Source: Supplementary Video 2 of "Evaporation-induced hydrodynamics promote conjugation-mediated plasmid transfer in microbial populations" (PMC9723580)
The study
The authors place small liquid droplets of Escherichia coli in settings that differ in evaporation and in the water flow inside the droplet, and ask how this affects where cells lie and how much conjugative plasmid passes between them. The settings are non-evaporative, evaporative on plain agar, and evaporative on agar containing 1% polyethylene glycol (PEG), which the authors call the Marangoni convection condition (Marangoni flow is driven by differences in surface tension).

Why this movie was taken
It films the PEG condition; a companion movie shows an evaporating droplet without this treatment. The cells are E. coli K12, the plasmid recipient strain, carrying pNW33n, which encodes GFP (green = these cells). The initial concentration was 10^5 CFU/µL. In the study's droplet experiments, droplets were 2 µl and evaporated at 30% relative humidity. Single fluorescence view, 10× magnification, recorded at 488 nm, shown at 20× speed. No clock or scale bar is visible in the supplied frames; total real duration is not stated.

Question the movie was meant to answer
How do the cells move within the droplet as it evaporates under this condition, and how are they distributed over time?

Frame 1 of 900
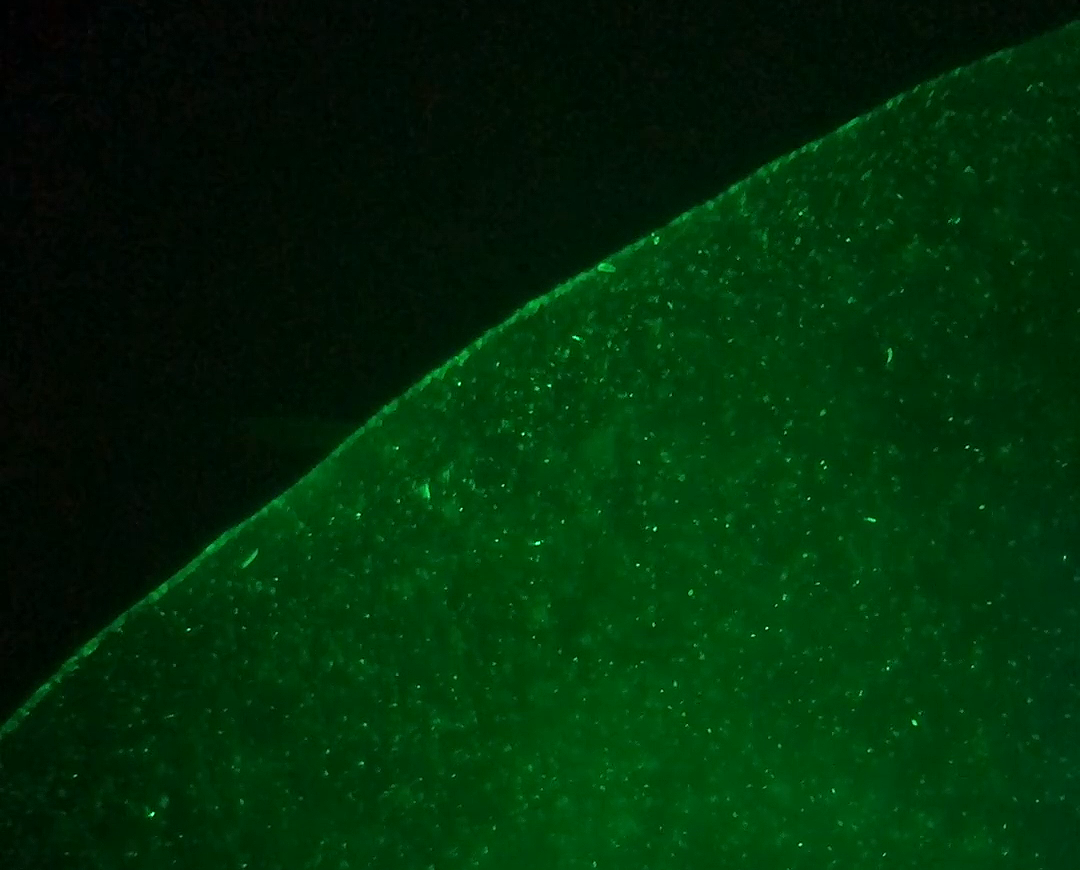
The system is a population of E. coli recipient cells suspended in a droplet drying on PEG-containing agar, about 2 × 10^5 cells if the volume is the study's usual 2 µl. Each cell makes GFP from pNW33n, so the signal reports where recipients are. No donors are mentioned, so the movie tests cell encounter and crowding, not plasmid transfer itself. Conjugation needs a donor and recipient to touch, so whatever gathers cells could set how often they mate.

In other drying droplets with a pinned edge, water leaves fastest at the rim, and the replacing capillary flow carries particles outward into a "coffee ring". Surface-tension gradients can instead drive Marangoni recirculation, which may return cells inward. The cells' own swimming could add to either, though bulk flow can outpace it.

At the start, the cells are still dispersed: single cells and a few larger bodies, probably clumps or elongated cells, lie throughout the visible sector, over a haze from cells out of focus. A thin, brighter band already follows the contact line, with somewhat more cells just inside it. This may be early deposition, although light gathered at the curved liquid edge could contribute. One frame cannot show flow direction.

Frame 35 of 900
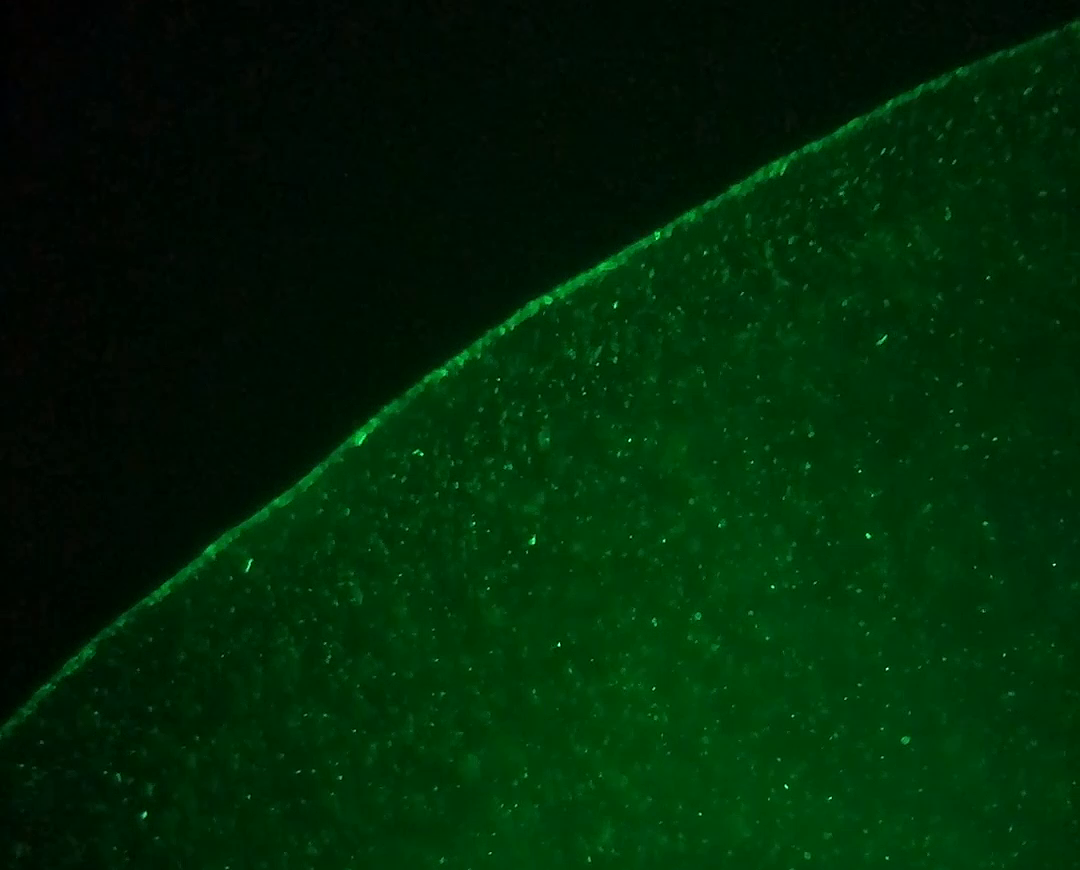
Outward flow is now carrying *E. coli* to a pinned contact line, where they are starting to build a rim. The droplet edge has not moved, while its band of GFP-labelled cells has become brighter and more continuous. This growth supports the earlier reading of real deposition, although edge optics may still add some brightness. One large body, probably a clump or elongated cell, drifts steadily from inside the droplet to the rim and speeds up as it nears it. This fits capillary flow replacing water lost at the edge, and flow carries such a body more plausibly than swimming does.

Transport is uneven: a bright clump farther inside barely moves, and cells remain dispersed there. Another body reaches the rim and lingers, then a similar one appears just inside it. If it is the same body, it may have been swept back by local recirculation, but its identity is uncertain. So far the pattern resembles early coffee-ring formation, with no clear population-wide inward return from Marangoni flow.

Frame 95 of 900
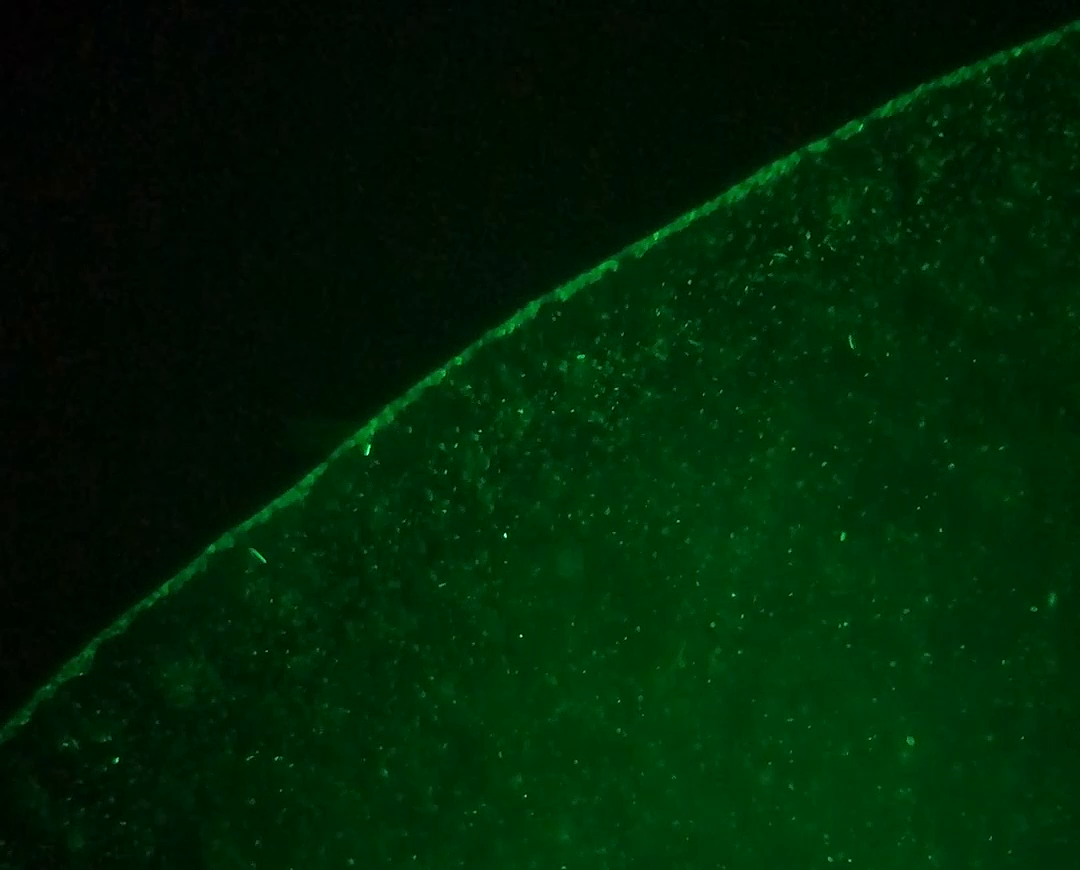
Outward flow still carries most in-focus *E. coli* toward the rim, yet the rim is gaining little, so a return flow is probably starting near the edge. About four in five recipients in the zone set back from the rim move outward, fastest there, and then slow markedly in the last strip. The contact line stays pinned and its band is lumpy, but its total signal only holds about level while the deeper interior dims. The last strip thins more than the interior does, and recipients gather loosely just behind it.

Simple outward capillary flow should feed the rim instead. Surface-tension-driven flow could lift cells from the strip and carry them back. In other drying droplets containing PEG, outward flow concentrates PEG at the edge, and inward Marangoni flow starts only after this gradient has built up [PMC5428518]. Cells settling or crossing the focal plane could contribute.

Two larger bodies are held near this zone. A long one just inside the rim keeps changing orientation but barely moves, as if turned by local shear, and a bright one hangs on the rim's inner side, probably partly attached. No body yet completes a circulation loop.

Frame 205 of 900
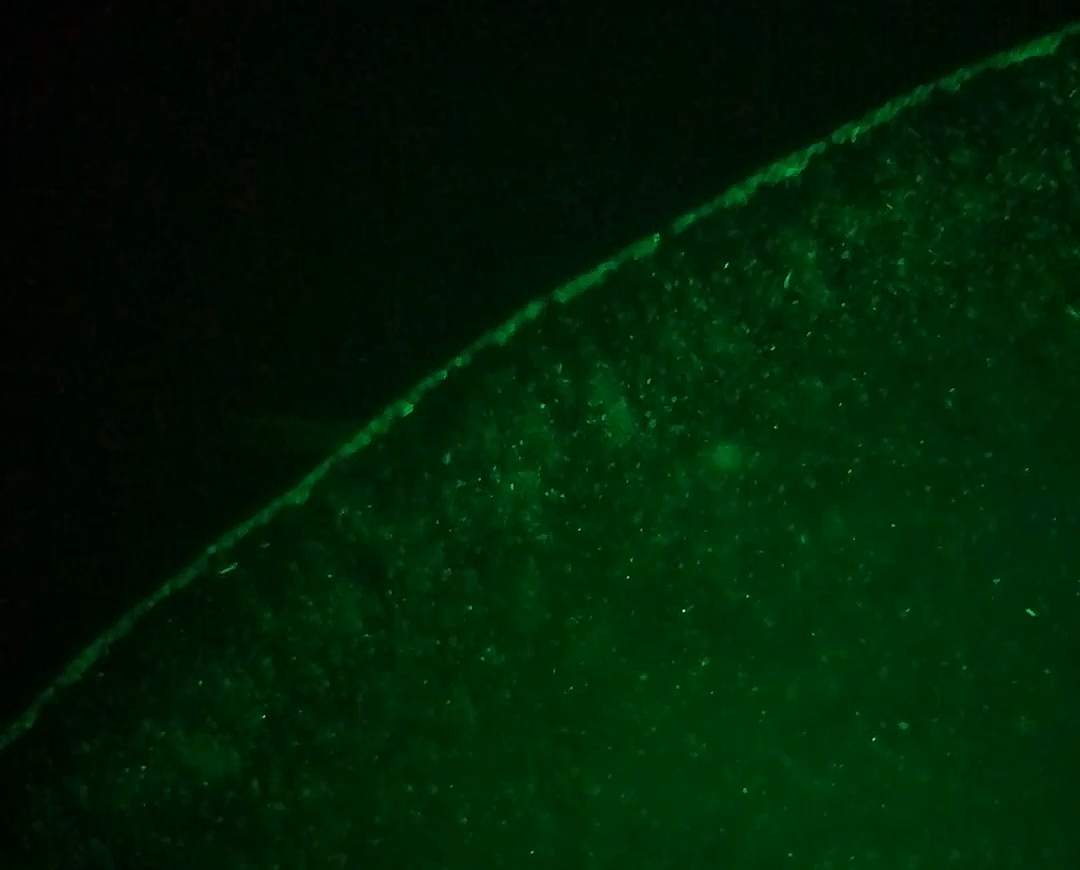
Recirculation now shows in a single body. The bright body that hung on the rim detaches, moves inward, returns, and repeats this within a few frames each time, with several approaches to the rim. It is often blurred when farthest in and sharp as it heads rimward, so it probably travels outward near the focal plane and back at another depth. Its brightness and closely spaced positions make one body the likely reading. The repeated reversal fits a near-edge roll, probably Marangoni-driven, better than swimming.

The rim is now losing signal, by about a quarter, while the interior loses only about a seventh. Bleaching alone therefore does not explain it; loosening deposits or cells leaving focus may. The band also develops thin places and small gaps, though the contact line is still pinned.

Meanwhile the strip behind the rim empties and the belt of recipients beyond it holds its signal, with hazy patches drawn toward the edge like plumes. In-focus cells still stream outward through this belt, and a long curved body farther in joins them. Cells are thus delivered toward the edge but held off it. The long body just inside the rim turns, touches the band, and lies clear of it again.

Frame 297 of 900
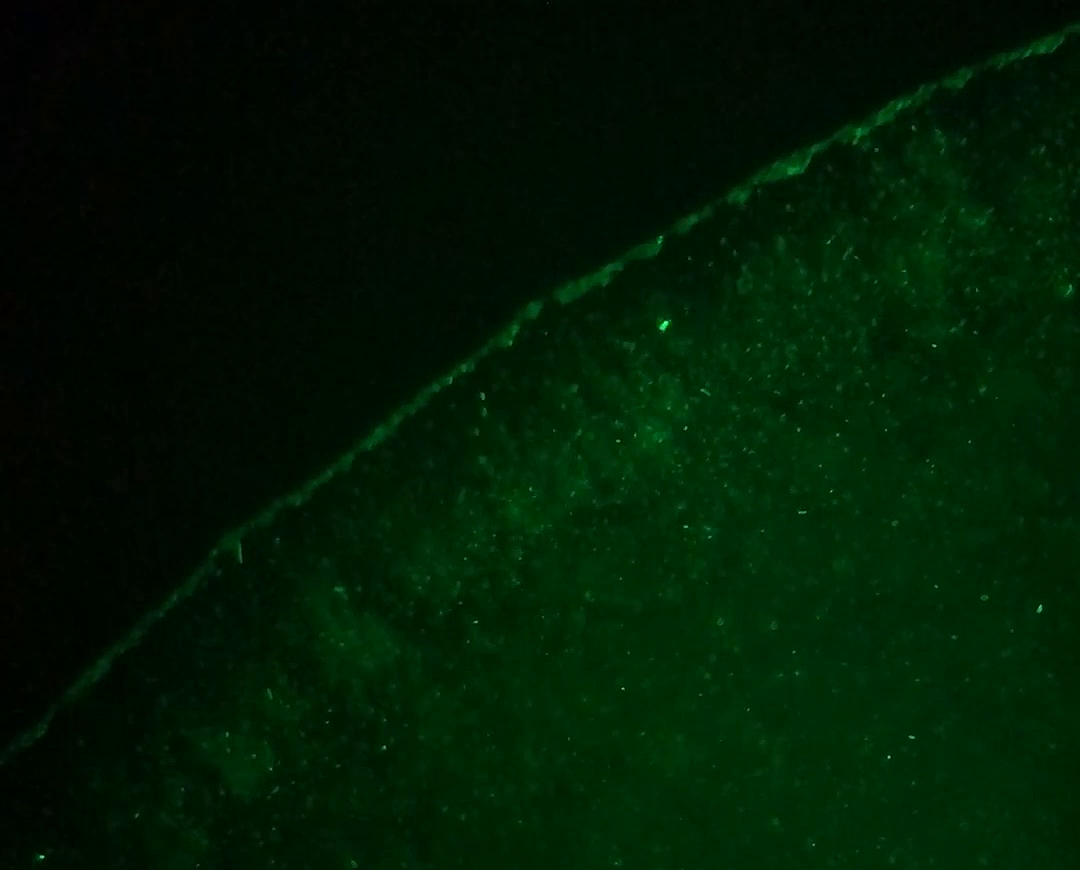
A second large body enters the near-edge roll and shows where outward transport turns back. A clump that began as a blurred glow well inside drifts rimward, sharpening and tumbling, and speeds up across the sparse strip. Close to the rim it is thrown back inward as a blurred glow, sharpens, runs rimward again and repeats this. The blur marks a change of depth, so *E. coli* probably move outward at one level and return at another. Marangoni stress is the probable driver. The clump goes from steady drift to cycling as it crosses the belt's outer side, which places the roll in the strip between belt and rim.

The recipient belt draws back even though its in-focus cells still move outward, faster than before. The roll is therefore probably widening inward and stopping cells farther from the edge, rather than the whole population moving inward. Hazy patches persist along the belt.

The contact line, pinned until now, starts to give way: it holds at a few points and sags slightly inward between them. Its cell band keeps thinning, faster than bleaching of the interior would explain. The long body near the edge swings round and meets the line at one kink, where it may be lodged.

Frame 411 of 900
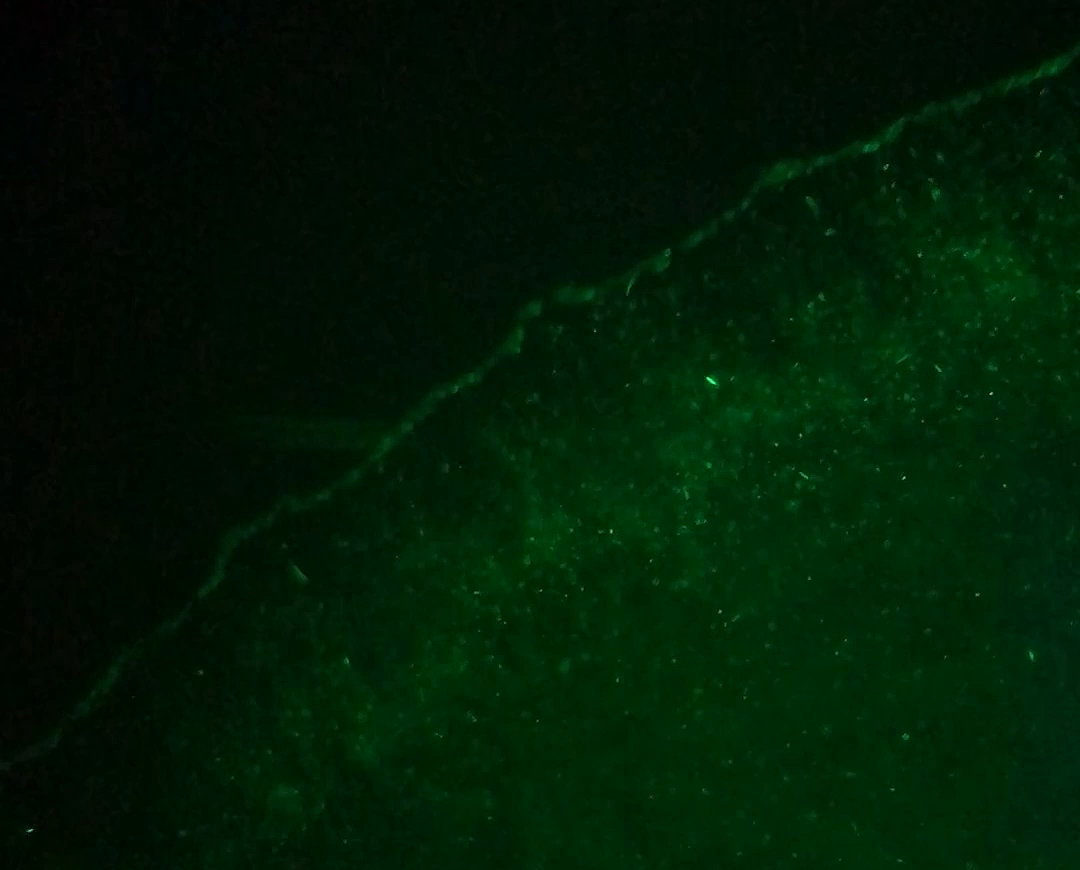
The near-edge roll is now deepening: the bright clump circulates again and again, and its inward turning point moves farther into the droplet. It makes about eight fast circuits, sharp as it approaches the rim and usually blurred as it returns. For a while it sticks to the rim without moving, then comes free and resumes with longer circuits. Contact with the rim is therefore reversible. Bulk flow explains such regular motion far better than swimming, and Marangoni stress is its probable driver.

The belt of *E. coli* shifts inward and its patches merge into a denser, more continuous band, while in-focus recipients within it still move outward, faster than earlier. The belt is probably where outward-moving cells meet the growing roll and are lifted back, so it retreats as the roll widens.

The margin retreats between its sticking points and becomes clearly scalloped. Its cell band thins and loses almost half its peak signal while the belt does not fade, so bleaching alone is unlikely. The long body that met the kink stays there at first, then comes free and moves inward. A stick-and-slip margin has also been reported for other PEG droplets [PMC5428518], although the receding edge may itself push some liquid inward.

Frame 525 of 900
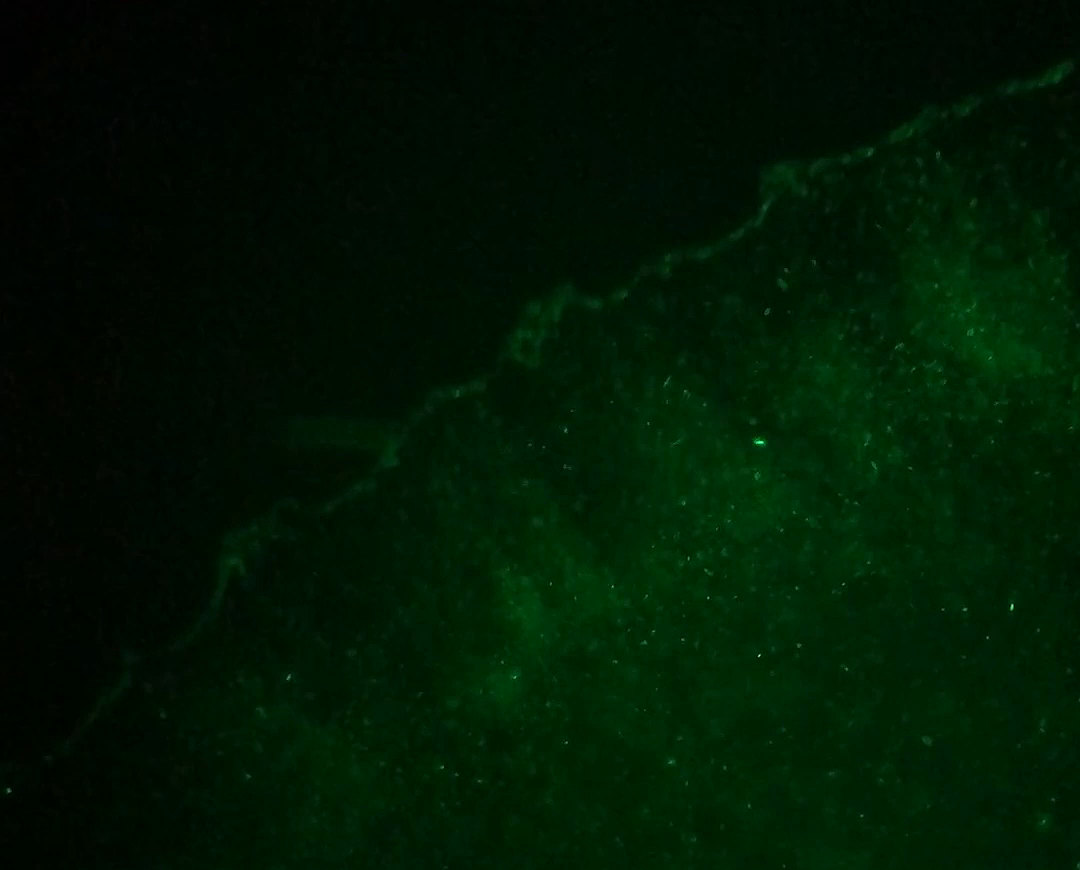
The roll now occupies a wide near-edge zone detached from the rim. The bright clump completes about ten more circuits, usually sharp on the rimward leg and blurred on the return, which is about as quick. Its inward turning point moves deeper still, while on most circuits it turns well short of the margin. Outward-moving *E. coli* are thus intercepted before they can feed a coffee ring. Other bodies drifting rimward also change from smooth paths to erratic jumps when they reach this zone, so the clump is not a special case. Marangoni stress remains the probable driver.

The recipient belt keeps shifting inward with the roll, but breaks into a few dense lobes separated by sparser gaps, larger than the earlier patches. In other drying droplets, small inward jets from the contact line merge into larger ones [PMC6494804]; merging of neighbouring flows could enlarge the lobes here, or the uneven margin may shape them.

Between its sticking points the contact line recedes a little further, leaving folded, looped strands of GFP-labelled deposit at several of them, perhaps cohesive remnants of the early rim. The long body swings back to one kink, then leaves again. Overall dimming may be bleaching, but the inward shift of the lobes is not.

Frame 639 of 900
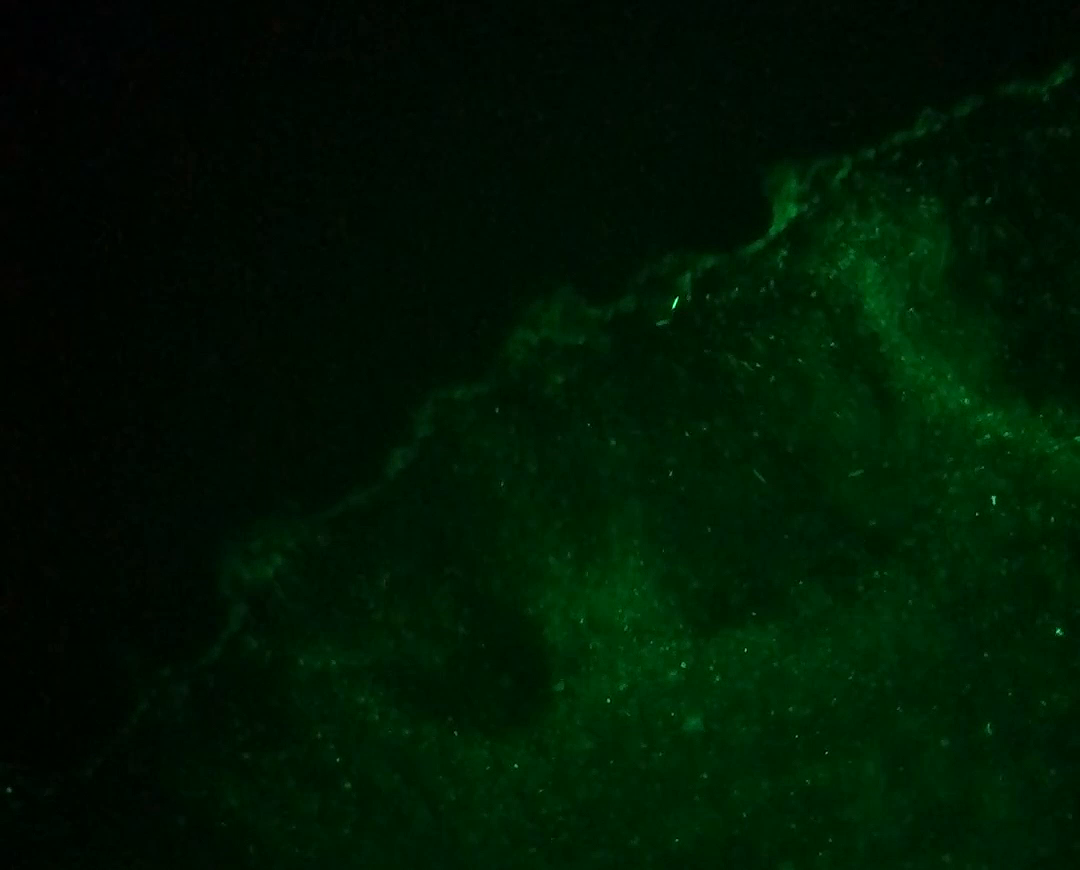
The recirculating droplet is now sorting its *E. coli* into dense, curved walls around cleared pockets. The lobe of recipients near the strongest kink tightens, step by step, into a narrow ridge that stretches from just behind that kink deep into the droplet, leaving a sparse region between the ridge and the margin beyond. A second dense mass forms farther along, beside another cleared pocket. Cells brighten locally while their neighbourhood empties, so they are being gathered, not simply bleached. Neighbouring recirculating flows probably converge along the ridges, and the uneven margin may set their spacing.

The inward shift described earlier is therefore not uniform: part of the ridge reaches rimward, in-focus cells beside it stream toward the margin, and GFP-labelled material thickens at the kink, perhaps because cells are delivered there. Elsewhere the rim stays faint and diffuse.

The bright clump keeps cycling through about the first half of this interval, with several more circuits. It then runs rimward once more, stops near the edge and keeps one orientation. It has probably lodged where the liquid has become too thin to carry it, so recirculation may no longer reach that spot.

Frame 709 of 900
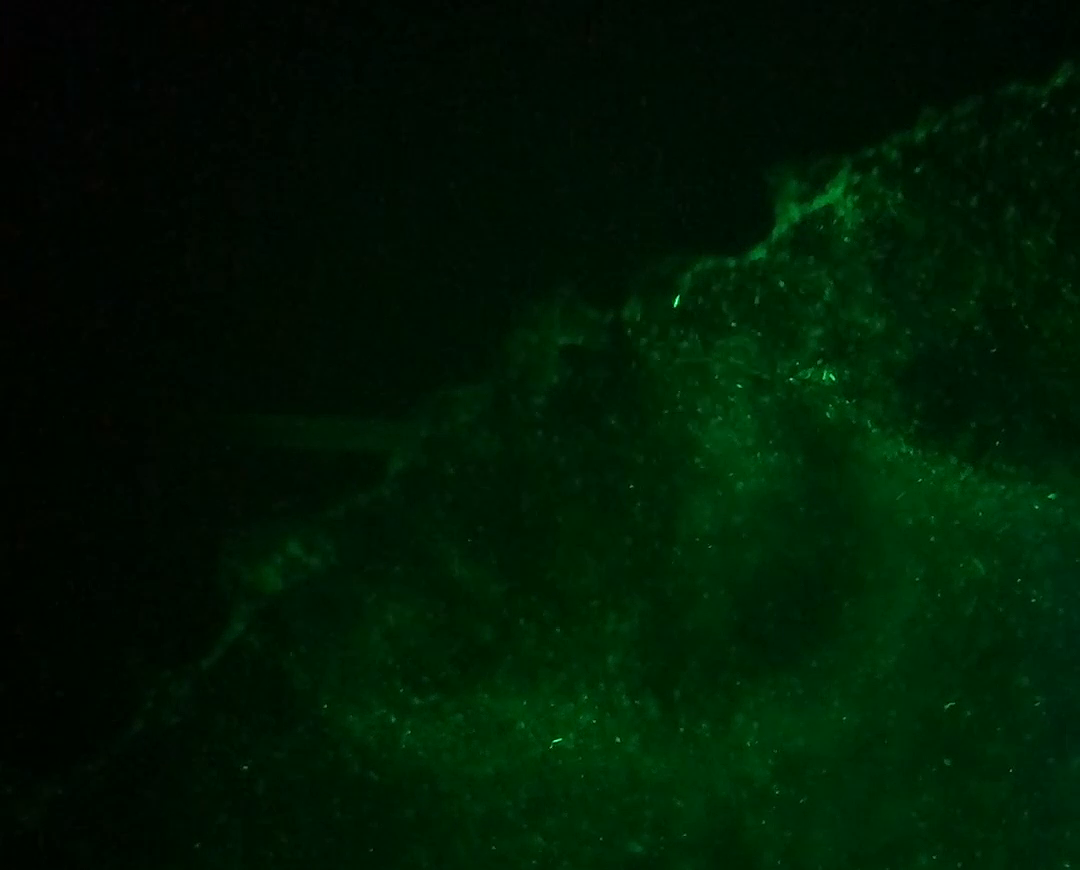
The recirculating flows are rearranging, so the dense walls of *E. coli* prove to be transient flow structures rather than settled deposits. The ridge first extends to the kink, where GFP-labelled material thickens. It then forks, and the new arm sweeps sideways behind the margin, curls and breaks into patches. The ridge loses its direct connection to the kink, while its deeper part shifts inward. Probably the neighbouring flow cells that met along it have changed size or strength as the liquid thins and the margin moves.

Bright, sharply focused cells or small clumps collect where the broken arm meets the remaining ridge, beside a cleared pocket. This suggests local convergence, though some may simply have come into focus. The second dense mass also moves inward and flattens into a broad belt, erasing the small pocket beside it.

The bright clump stays put in the same orientation while cells nearby are redistributed, supporting its lodging. Much of the rim remains sparse, so most visible recipients are still being moved about inside.

